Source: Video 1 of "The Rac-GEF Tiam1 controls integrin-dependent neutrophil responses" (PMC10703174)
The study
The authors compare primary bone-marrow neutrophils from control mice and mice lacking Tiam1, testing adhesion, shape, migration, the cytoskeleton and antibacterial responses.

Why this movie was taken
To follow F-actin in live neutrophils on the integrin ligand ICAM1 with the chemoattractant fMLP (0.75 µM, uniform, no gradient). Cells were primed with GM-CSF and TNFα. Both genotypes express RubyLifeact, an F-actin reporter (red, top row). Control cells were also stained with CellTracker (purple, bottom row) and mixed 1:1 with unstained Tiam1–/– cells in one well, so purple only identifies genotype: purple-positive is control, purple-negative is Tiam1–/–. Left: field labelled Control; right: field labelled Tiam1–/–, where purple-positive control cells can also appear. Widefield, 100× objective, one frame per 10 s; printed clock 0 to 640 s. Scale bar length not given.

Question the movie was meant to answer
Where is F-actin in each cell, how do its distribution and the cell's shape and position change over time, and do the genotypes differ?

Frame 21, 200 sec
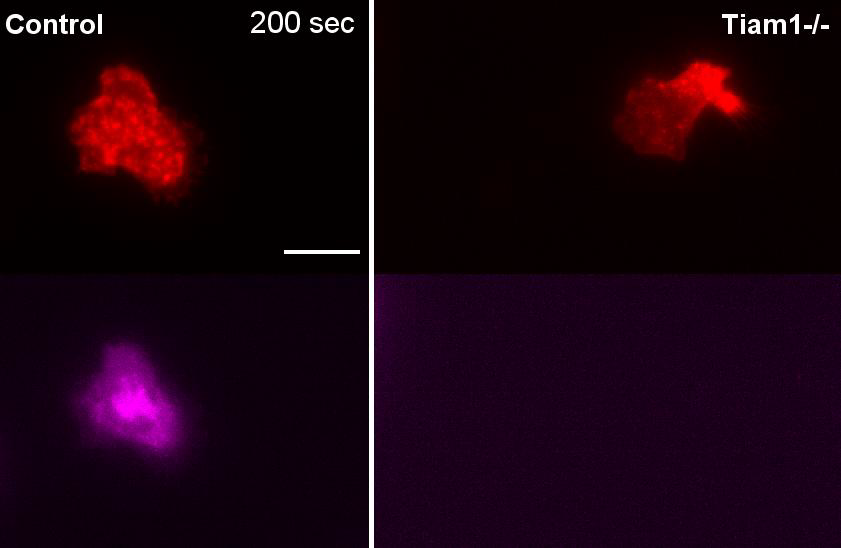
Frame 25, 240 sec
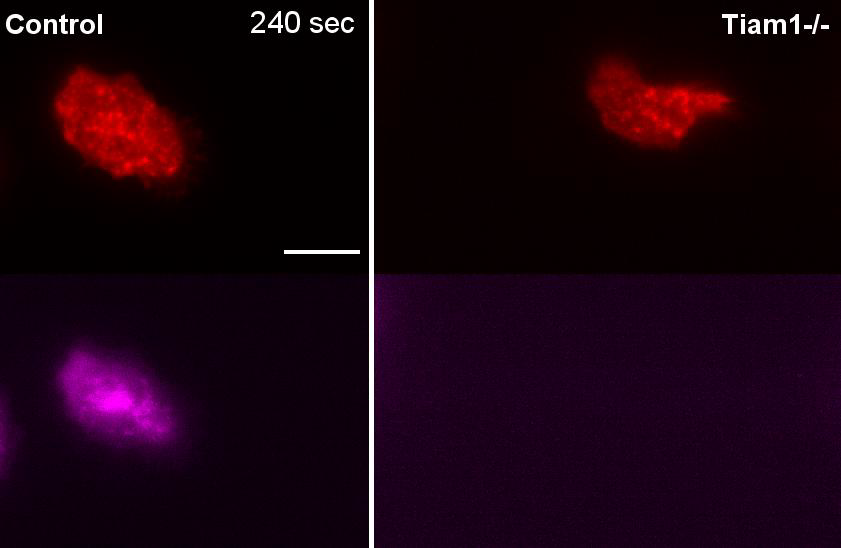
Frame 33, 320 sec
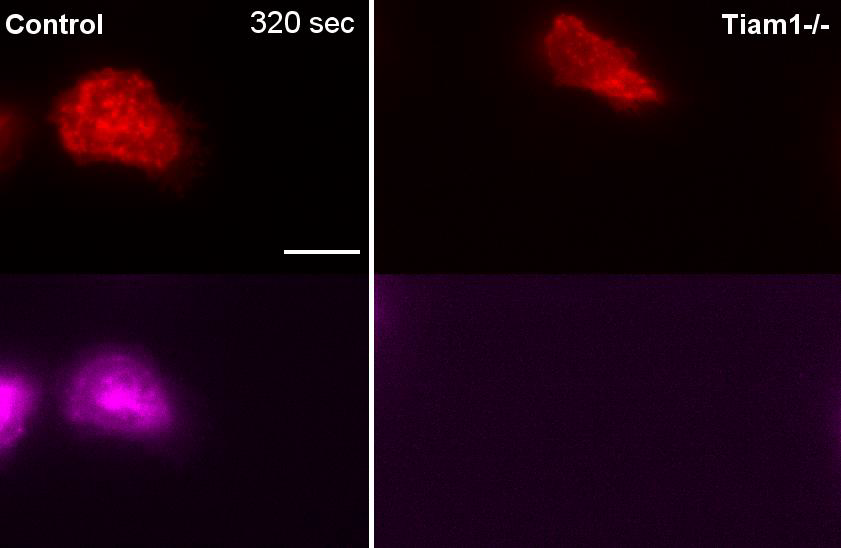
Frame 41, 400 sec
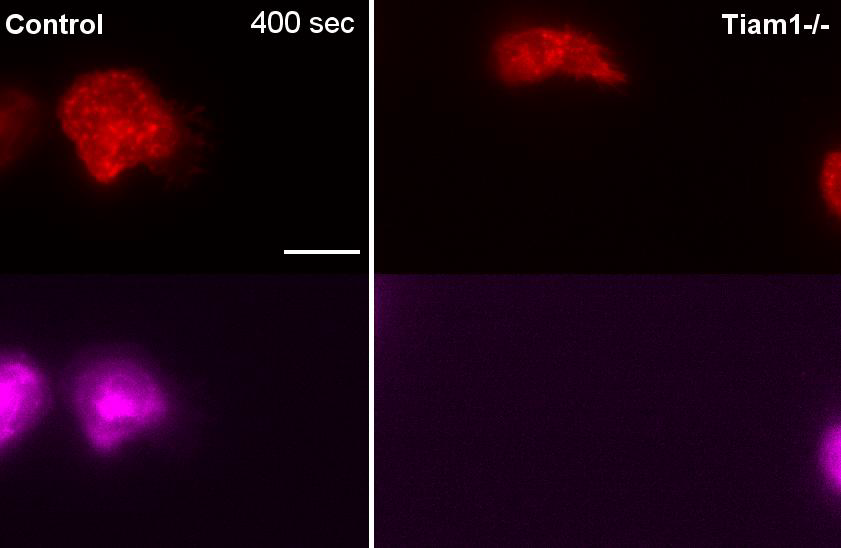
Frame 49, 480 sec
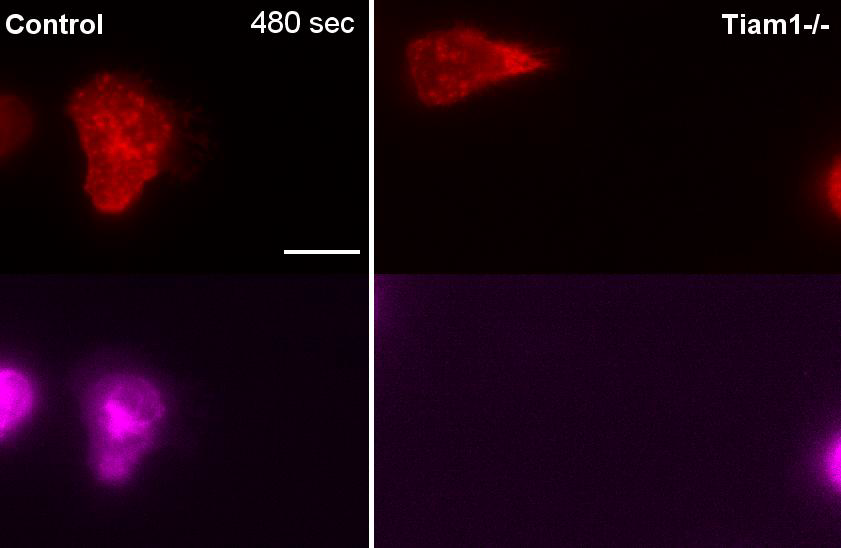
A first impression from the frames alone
The control cell's protrusive front sweeps one way around its perimeter instead of failing at random sites. Seen: the dominant lobe is at the top of the cell at 180-210 s, the upper left at 230-240 s, the left at 270-290 s, the lower left at about 360-380 s and the bottom from 400 to 510 s. This is about half a turn in one rotational sense, with the two-lobed stage at 180-200 s as an exception. The notes treat these as separate failed fronts. Established: Rac/Hem-1 actin waves can travel along neutrophil margins. Inference: under uniform fMLP, one excitable protrusion zone may circulate around a cell pinned at its tail. Successive lateral biasing of new lobes, or passive pivoting on the adhesion, are alternatives.

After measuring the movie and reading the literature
Neutrophil turns by replacing its stalled front
One control mouse neutrophil turned about half way round, but its front did not circle the rim smoothly: the first front wavered and stalled on the left, and a separate lobe then grew mainly downward from the bottom, although a stop-and-go shift of the front cannot be ruled out.

A neutrophil in uniform chemoattractant has no outside direction to follow, so how it changes direction reflects its own machinery. The first reader saw one control cell's lobe move from top to left to bottom and proposed a single protrusive front circulating around a pinned cell.

First the limit. The measurement used here can exclude a smooth sweep but not a stop-and-go one: it found 12 of 12 synthetic smooth sweeps and 0 of 12 pulsed ones.

The change of side is real. Newly covered area points up-left at frames 13-27 and downward from about frame 39, and heading is associated with time at both segmentation thresholds.

The smooth one-way sweep is not there. The drift score is 0.05 in this cell, inside its shuffled range, against 0.31-0.41 for smooth sweeps. Headings go back and forth between top and left, return to the top at frames 27-31, and pass through a period with no dominant direction. The left lobe stands still at 165-170 degrees, and in frame 37 the largest lobe is back at the upper left. From frame 39 to 53 the bottom lobe advances 61 pixels down and 20 sideways.

Some measurements lean the other way. The coarse order, a small protrusion at the lower left before the bottom lobe, the lobe's slight sideways shift and two single-lag scores all fit stepping in one sense. I give that about 20%.

Two assumptions fail. The cell is not simply pinned: its centroid moves about 5 µm up-left and then about 5 µm down (scale inferred), while its trailing fibres shift round. Nor does it pivot as a body: it becomes nearly round at frame 44 and lengthens along a new axis.

The best-supported account of this one cell is front replacement: the old front stalls and retracts, and a lobe on the flank takes over. The cause is untested. A control cell settles on the left at frames 29-33 as the left edge pulls back, but the measured gap is 3-4.5 µm and this is a single coincidence.

None of 5 other cells scored shows a smooth sweep; a wild-type cell in Video 4 turns about 70 degrees in the opposite sense.

In the passages and figures examined, the paper scores F-actin location and shows one still of this cell, with no sequence. Side-biased pseudopod replacement is published, including neutrophils, as is flank-driven turning in HL-60 cells. What remains is one example.

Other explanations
1. Smooth circulating front (about 3%). For: coarse order (Spearman 0.72-0.74). Against: drift score 0.05 against 0.31-0.41 for smooth sweeps, all 12 of which were detected; back-steps.
2. Stop-and-go lateral stepping in one sense (about 20%). For: coarse order, -147 before -90, sideways shift of the bottom lobe. Against: returns to the top at frames 27-31 and to 130 at frame 37; not testable by the drift score.
3. Two or three lobes at independent sites (about 15%). For: back-steps and coexisting lobes. Against: heading associated with time. One cell cannot separate it from biased replacement.
4. Passive pivoting (about 2%). Against: axis moves opposite to the claimed sense through roundness; texture rotation has median 0 (weak, correlations 0.07-0.54).
Separate question, compatible with 2, 3 or replacement: a landing neighbour as trigger (about 25%). For: purple signal at the left rises 32, 112, 214 at frames 29, 31, 33 as the left edge retreats from x = 36 to 47 to 52. Against: measured gap about 24-34 px (3-4.5 µm) in frames 29-43, no contact seen; 1 coincidence in 1 cell; the Video 4 cell turns with no neighbour visible in frame.

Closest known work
Nearest: PMC7725310 (opened in part): neutrophil and Dictyostelium pseudopods; new pseudopods in polarized cells mostly start beside the previous one, and an extending pseudopod inhibits a second. Same: successive, side-biased replacement. Differs: population kinetics, no half-turn case. Left as new: only this single example.
PMC10553818 (opened in part): HL-60 cells turn continuously under local optogenetic PI3K at a lateral edge; backs are insensitive. Same: turning through a flank. Differs: imposed stimulus, cell line.
PMC10332813 (opened in part): review of lateral edge waves in keratocytes, fibroblasts and Dictyostelium and Hem-1 waves in human neutrophils, the kind the reader proposed.
PMC3914813 (opened in part): states that protrusions travelling along the perimeter have been observed.
PMC2668753, PMC10150694, PMC8595366: search openings only.

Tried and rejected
Single-lag drift score: replaced, since one of two smooth synthetic sweeps lay inside its shuffled range at lag 4; the lag-averaged version detects 12 of 12. Sign-counting of heading steps: too noisy even for a synthetic sweep. Episode list with Spearman: 3-4 episodes, rho -0.2 to 0.8 with threshold. First neighbour gap (1 px): caused by glow; replaced in a check. Texture rotation alone: low correlations. A check failed; a check failed after its main table printed.

